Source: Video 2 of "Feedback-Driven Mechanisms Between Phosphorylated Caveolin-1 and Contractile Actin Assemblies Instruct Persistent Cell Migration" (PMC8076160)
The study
The authors use cultured human osteosarcoma (U2OS) cells to ask how actin structures and caveolin-1 (CAV-1), the main structural protein of caveolae, affect each other and cell migration.

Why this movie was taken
It is part of the basic description of CAV-1 vesicles in living, otherwise untreated cells. Cells transiently co-express CAV-1-mEGFP (vesicles, taken to be green) and mCherry-actin (actin filaments, taken to be red). Single panel: a small cropped region, one focal plane, spinning disk confocal, one frame per second. The printed clock runs from 00:00 to 01:58 (min:s). White and yellow arrows mark the authors' starting and ending positions for a chosen vesicle. Scale bar 5 µm.

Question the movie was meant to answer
Do CAV-1 vesicles move over time, and how does any movement relate to the nearby actin filaments?

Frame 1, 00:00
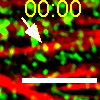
This strip of a living U2OS cell, under 7 µm across, holds two systems that share the cell cortex: contractile actin bundles, reported by mCherry-actin, and membrane carrying CAV-1-mEGFP. In other work, CAV-1 oligomers and cavins shape flask-like caveolae of roughly 60–80 nm, which can stay anchored at the plasma membrane, partly through actin linkers such as filamin A and EHD2, flatten under tension, or pinch off and travel as vesicles. Actin could therefore hold CAV-1 carriers in place, fence them in, guide them, or carry them along if the bundles themselves flow.

At the start, the cell has mostly parallel actin bundles, with one thick bundle crossing at an angle. The authors' caption for contractile transverse arcs, which drift toward the cell centre, fits this clip best, though one frame cannot tell arcs from other stress fibres. CAV-1 occupies both actin-rich and actin-poor zones: some spots overlap bundles, including the one at the arrow tip and a neighbour on the same fibre, while others lie in the gaps as round, elongated or branched structures. The smallest spots are near the resolution limit, so each could be one caveola or several; the larger shapes are probably clusters or tubular membrane. Overlap in one plane does not prove attachment. Motion cannot yet be judged; the test is whether the marked vesicle stays on its fibre, moves with it, follows it or leaves it.

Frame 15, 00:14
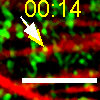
Over these 14 s two CAV-1 populations behave differently. The marked vesicle stays compact on its actin bundle, shifting only about 0.1 µm; all the bundles move sideways by a similar 0.1 µm, so the vesicle may be riding with them, by tethering or by confinement at the cortex. Another spot on the lower bundle also stays put, but actin overlap does not guarantee persistence: the marked vesicle's neighbour stretches by 3 s, and from 4 s a thin CAV-1 strand up to about 1.5 µm long lies in its place, running across the bundle into the gap below.

CAV-1 membrane in the actin-poor gaps remodels within seconds, while the bundles keep their layout. Just below the marked vesicle, an oblong structure rounds up by 7 s, spreads sideways by 12 s, then shows a hooked extension about 1 µm long reaching toward the next bundle. Farther along this gap, branched and compact shapes give way to V-shaped strands, one of which also crosses the bundle at 12–14 s.

These strands are probably flexible membrane tubules, perhaps pulled by motors on unlabelled microtubules, although closely spaced vesicles moving during an exposure could look similar. Because strands cross it, the bundle looks more like an anchor for some carriers than a boundary or a track, unless they pass above or below it.

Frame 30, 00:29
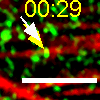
The marked CAV-1 carrier holds its place along the actin bundle and moves sideways with it, while its own shape changes. All the bundles keep drifting across their axes, by about 0.3 µm since the start, and the carrier has shifted by about the same amount, so it is riding with the actin or with the cortex that both share. It is a compact spot until about 21 s. From 22 s it is elongated, reaching about 0.7 µm, with one end still overlapping actin and the other at the bundle's lower edge. Because this shape persists, it probably reflects a short tubule growing out or a second carrier arriving alongside; these frames cannot separate the two. Either way, the carrier is not using this fibre as a track, and partial tethering remains plausible.

Membrane in the gaps keeps switching between extended and compact forms. The hooked extension is gone by 16 s, thin strands reappear intermittently, and by 29 s the main body is a rounded mass against the bundle. Above, a round spot barely moves while CAV-1 membrane beside it stretches from the upper bundle into the gap between 24 and 29 s. This reversibility fits brief pulling and recoil of tubules, though movement through focus could contribute.

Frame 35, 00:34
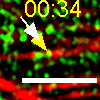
The marked CAV-1 carrier contracts back to a compact spot on its actin bundle, so the elongation at 22–29 s was temporary. It rounds up by 30 s, looks slightly oval at 31 s and is small and actin-overlapping by 32 s, with faint CAV-1 membrane now lying below it. A tubule that retracted or broke, or a second carrier that moved off, would both fit. The carrier moves about 0.2 µm along the fibre, but almost all of this comes in the single second from 31 to 32 s, when the actin pattern and the CAV-1 pattern jump together by about 0.2 µm. Such an abrupt jump of everything is probably a jerk of the whole field, not travel along the fibre.

The rounded mass beside it changes faster. It stretches away from the bundle at 31 s, extends onto the actin at 32 s, and by 34 s one part lies on the bundle while a separate spot remains in the gap. This looks like tubule extension and possible fission. Actin therefore does not exclude this membrane, as the strands that crossed the bundle earlier also showed, though it could be passing above or below the fibre.

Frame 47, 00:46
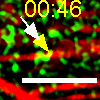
The marked CAV-1 carrier keeps its place on the actin bundle, moving only about 0.15 µm in all while the bundles drift a similar distance sideways, as more mobile CAV-1 membrane meets it and reshapes around it. The neighbouring membrane sits on the bundle at 38 s, touches the carrier by 40 s and is packed against its lower side at 42 s. At 43–45 s the two form one continuous dumbbell, a smaller end on actin and a larger, brighter body in the gap just below. At 46 s the CAV-1 signal forms a continuous arc about 1.2 µm long, curving back along the bundle's lower edge.

The roughly 0.5 µm approach ran parallel to the fibre, so actin may briefly guide this membrane, although its exit into the gap argues against sustained track-like transport. Contact could mean docking, transient fusion or simple overlap; the signal does not break between the two from 43 to 46 s, so these frames can neither show nor exclude fusion. The carrier cannot be told apart from its neighbour during this contact, so its persistence is inferred from the signal that stays on actin. Elsewhere in the gap, branched strands become a compact body by 46 s, again showing reversible remodelling while the actin layout holds.

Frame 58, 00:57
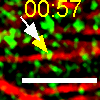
The marked CAV-1 carrier sheds or parts from the membrane gathered beside it, yet stays on its actin bundle. The arc shortens and turns across the fibre by 50–53 s. Between 53 and 54 s its bright end moves about 0.35 µm farther into the gap, and the CAV-1 signal between the two falls to background. A faint strand links them at 55 s, thins at 56 s and is gone by 57 s, when the carrier is compact and a separate elongated body lies about 1 µm away. A tubule stretched from a held base and then cut would fit, but the gap at 54 s came before the strand, so a tubule wavering through focus or two carriers moving apart remain equally possible. The direction, across the bundle, again argues against actin as the track; the pull could come from unlabelled microtubules.

The bundles drift another 0.1 µm or so across their axes, and the carrier stays within about 0.15 µm of the middle of its own. Above, the rounded CAV-1 mass at the upper bundle also becomes dynamic. It divides across dim actin at 50 s, appears continuous at 52 and 55 s, and by 57 s most of it lies beyond that actin. Weak actin is evidently not a firm barrier, while the bundle layout persists.

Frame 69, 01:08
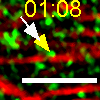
The marked CAV-1 carrier loosens its overlap with the actin bundle without leaving it. It still overlaps actin at 61 s, lies stretched along the bundle's upper edge at 62–64 s, then rounds up there by 66–68 s. It ends about 0.2 µm farther along the fibre, while the bundle itself moves slightly the other way across its axis. A flexible tether would allow this slack; so would confinement beside the fibre. The shift is too small to show directed transport. The body it parted from fades within seconds, so its route cannot be followed.

Above, the large CAV-1 mass appears to unpack. As it shrinks toward a compact spot, separate puncta give way to a strand about 1.2 µm long by 61 s, a V shape at 64 s and branched and curved strands at 66 s, largely faded by 68 s. Membrane drawn from the mass into tubules would fit, though focus changes or merging vesicles could contribute. These strands cross dim actin, again showing it is a permeable boundary.

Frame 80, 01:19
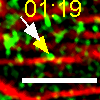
The marked CAV-1 carrier touches its actin bundle again briefly, then rides beside it. It overlaps actin by 70 s and stretches obliquely onto the bundle at 74 s, is compact at 75 s, lengthens along the fibre at 77 s and is compact again at 79 s. By then its centre lies about 0.25–0.3 µm from the middle of the bundle, as at 68 s, and it has slipped back by about half of its earlier slide along the fibre. Bundle and carrier have both moved on sideways by 0.1 µm or slightly more. Repeated deformation with a steady offset supports flexible tethering or local confinement beside moving actin; the tether itself cannot be seen.

Nearby CAV-1 membrane is far less settled. In the gap below, a bright body appears by 72 s, lies flattened parallel to the fibre at 74 s, and is followed by a spot touching actin at 75 s and a round body back in the gap at 77 s. These may be different carriers passing through focus. Another carrier, farther along the bundle, keeps actin contact from 75 to 79 s, so brief retention may not be unique to the marked one.

Above, the compact spot extends across the upper bundle by 79 s, probably as a tubule, showing that its membrane can be drawn out again.

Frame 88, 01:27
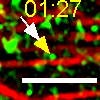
The marked CAV-1 carrier loses its overlap with the actin bundle because the bundle moves on while the carrier lags. It lies stretched onto actin at 80–82 s, is compact just beside the bundle at 83 s, lengthens along the bundle's edge at 84–85 s and is compact again by 86–87 s, now about 0.4 µm from the bundle's middle. The bundles shift about 0.15 µm sideways, and the large CAV-1 mass on dim actin shifts by about the same amount, but the marked carrier does not. Because other CAV-1 does follow, drift between the two channels is an unlikely explanation. This weakens rigid attachment of the marked carrier to its bundle; anchorage in the plasma membrane, or a slack tether, fits better.

Another round carrier gives the clearest candidate so far for travel along actin. It starts on the thick oblique bundle and by 86 s has moved about 0.9 µm roughly parallel to it, drawing away from the actin before slipping partly back at 87 s with a thin tail. Guidance by actin is possible, as is pulling along unlabelled microtubules.

That large CAV-1 mass retracts its prongs into an oblique body by 82 s, then regrows a V shape, showing reversible remodelling across dim actin.

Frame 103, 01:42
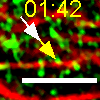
The marked CAV-1 carrier now makes its largest sustained shift and regains actin contact. It is drawn out obliquely toward the bundle at 90 s, faint at 92 s and compact again by 94 s. It then creeps until 102 s, ending about 0.35 µm farther along the fibre and about 0.3 µm farther across it, with its lower end overlapping actin. The bundles drift only 0.1–0.15 µm across in this time, so the lagging carrier catches up with its bundle instead of being left behind. A slow step of this size fits recoil of a slack tether or confined diffusion better than motor-driven runs, although brief guidance by actin is possible.

A second carrier lies at the bundle's lower edge in most frames from 93 to 102 s. It slides about 0.45 µm along that edge by 97 s, in the direction opposite to the marked carrier, and is away from the edge at 101 s. Neighbours moving opposite ways along one fibre argue against the fibre sweeping both lengthwise.

In the upper gap, the CAV-1 mass rounds up against the upper bundle, and a compact body lies back in the gap by 97 s. Another body sits on dim actin; by 102 s a strand about 1.3 µm long spans both places. Rapid tubule extension or bridging of two carriers would fit. CAV-1 membrane also straddles the marked carrier's bundle, so even strong actin does not separate the gaps completely, unless the membrane passes above or below it.

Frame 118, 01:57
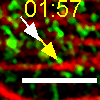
The marked CAV-1 carrier is still beside the same actin bundle, although that bundle has by now moved about 1.2 µm across its axis since the start, so the carrier has been carried along and not held in one place. It overlaps actin at 104–107 s, stretches obliquely onto the bundle by 112–114 s, then is compact at its upper edge by 117 s. In this interval the bundle shifts sideways by about 0.15 µm while the carrier edges forward and slips back, with little net movement across, again pointing to a slack tether or membrane anchorage rather than rigid coupling.

The second carrier's site at the bundle's lower edge is occupied only on and off: CAV-1 signal is gone from it by 104 s, is back at 107 s, absent at 110 s and bright again at 112 s. One carrier making short excursions or several visiting a preferred site would both fit.

In the upper gap, the long strand gives way to a round body and puncta by 104 s. The body opens into an oval loop about 1 µm long at 107 s, and another loop about 1 µm across appears near dim actin at 110 s, then separate spots, then strands again at 114 s. Curled tubules or clustered vesicles could produce this. Actin bundles persist throughout, more a moving, loose anchor than a track.

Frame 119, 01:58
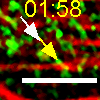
The marked CAV-1 carrier is drawn out again, its signal changing in one second from a compact spot at the bundle's upper edge to an oblique streak about 0.8 µm long across the actin. The far end almost meets CAV-1 membrane in the gap below, so a tubule or a second carrier crossing in or near this plane would fit. Nearby, the large CAV-1 body loses the strand that joined it to a smaller one, leaving a short stub. That suggests tubule scission or recoil, although one frame cannot exclude loss of focus. In the upper gap, CAV-1 membrane straightens into a strand over dim actin.

The actin layout barely changes, so remodelling this fast probably depends on membrane tension or unlabelled microtubules. The authors' arrows fit slow, cumulative displacement of this carrier: it lies about 1.3 µm from where it began, having moved obliquely, partly sideways in the direction of the drifting bundles and partly along its own. The arrow tips lie about 1.7 µm apart only because they are placed at different distances from it.

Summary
Actin bundles and CAV-1 membrane share this strip of living cell but move on two time scales. All the bundles drift slowly and steadily in one direction, keeping their order, by about 1.0–1.5 µm across their axes in 118 s (roughly 0.5–0.75 µm/min). This matches the authors' caption for contractile transverse arcs in retrograde flow. CAV-1 membrane in the gaps remodels within seconds, alternating between compact bodies and strands, V shapes or loops (4–14, 59–68, 82–87 and 102–114 s). Strands cross both dim and bright actin from 4 s onward.

The marked carrier stays within about 0.4 µm of the middle of one moving bundle. It elongates at 22–29 s, touches neighbouring membrane by 40 s and is continuous with it at 43–53 s. The two part at 54 s; a faint strand shows at 55–56 s and is gone by 57 s. From about 62 s the carrier lags behind its bundle, loses actin overlap by 87 s and regains it by 102 s.

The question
Largely answered for slow movement. CAV-1 vesicles do move: the marked one ends about 1.3 µm from its start, near 0.65 µm/min, visible by comparing 00:00, 00:34, 01:08, 01:27 and 01:58. About 0.85 µm of this lies across the bundle, in the direction of the bundle's own 1.2 µm drift, so most of its sideways path is explained by moving with actin. About 1 µm lies along the bundle. Roughly 0.6 µm of that is shared with the CAV-1 pattern as a whole, including a jump of about 0.2 µm by both labels at 31–32 s that is probably a jerk of the field; the rest is slip along the fibre. In other U2OS recordings, CAV-1 vesicles running along actin exceed 0.2 µm/s [PMC8800513]; this carrier averages about 0.01 µm/s, so it rides with actin and does not run along it. Other CAV-1 membrane moves faster and crosses bundles. The strip shows no cell edge, so "toward the cell centre" rests on the caption. Attachment and cause remain unproven without depth information or perturbation.

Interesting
1. Actin and some CAV-1 structures flow together: the large mass on dim actin moves about 0.85 µm with the bundles until 87 s, then rounds up and falls back while they go on. One side of the strip moves farther than the other (about 1.4 against 1.0 µm) and the marked bundle turns slightly, so simple stage drift cannot explain it all, though rotation of the cell could add. In other work, U2OS arcs flow inward and fuse into thicker contractile bundles [PMC4714978]. Confidence is high for shared movement, moderate for retrograde flow. Substrate beads and a view of the cell edge would settle the direction; inhibiting myosin II would test contractility.

2. The marked carrier lags behind its bundle while other CAV-1 follows, then catches up (83–102 s), suggesting a slack tether or membrane anchorage. Confidence is moderate to low, since confinement would look similar and the carrier cannot be told from its neighbour at 43–53 s. Tracking it relative to actin in TIRF, with and without filamin A or EHD2 depletion, would help.

3. CAV-1 membrane appears to stretch into tubules and divide, as at 52–57 s, which could release mobile carriers from a held base. Confidence is moderate for tubules, low for fission, because the link vanished at 54 s and reappeared; overexpressed CAV-1 may also alter membrane shape. Endogenous tagging, fast volumetric imaging, a microtubule label with brief nocodazole, and dynamin inhibition would test this.

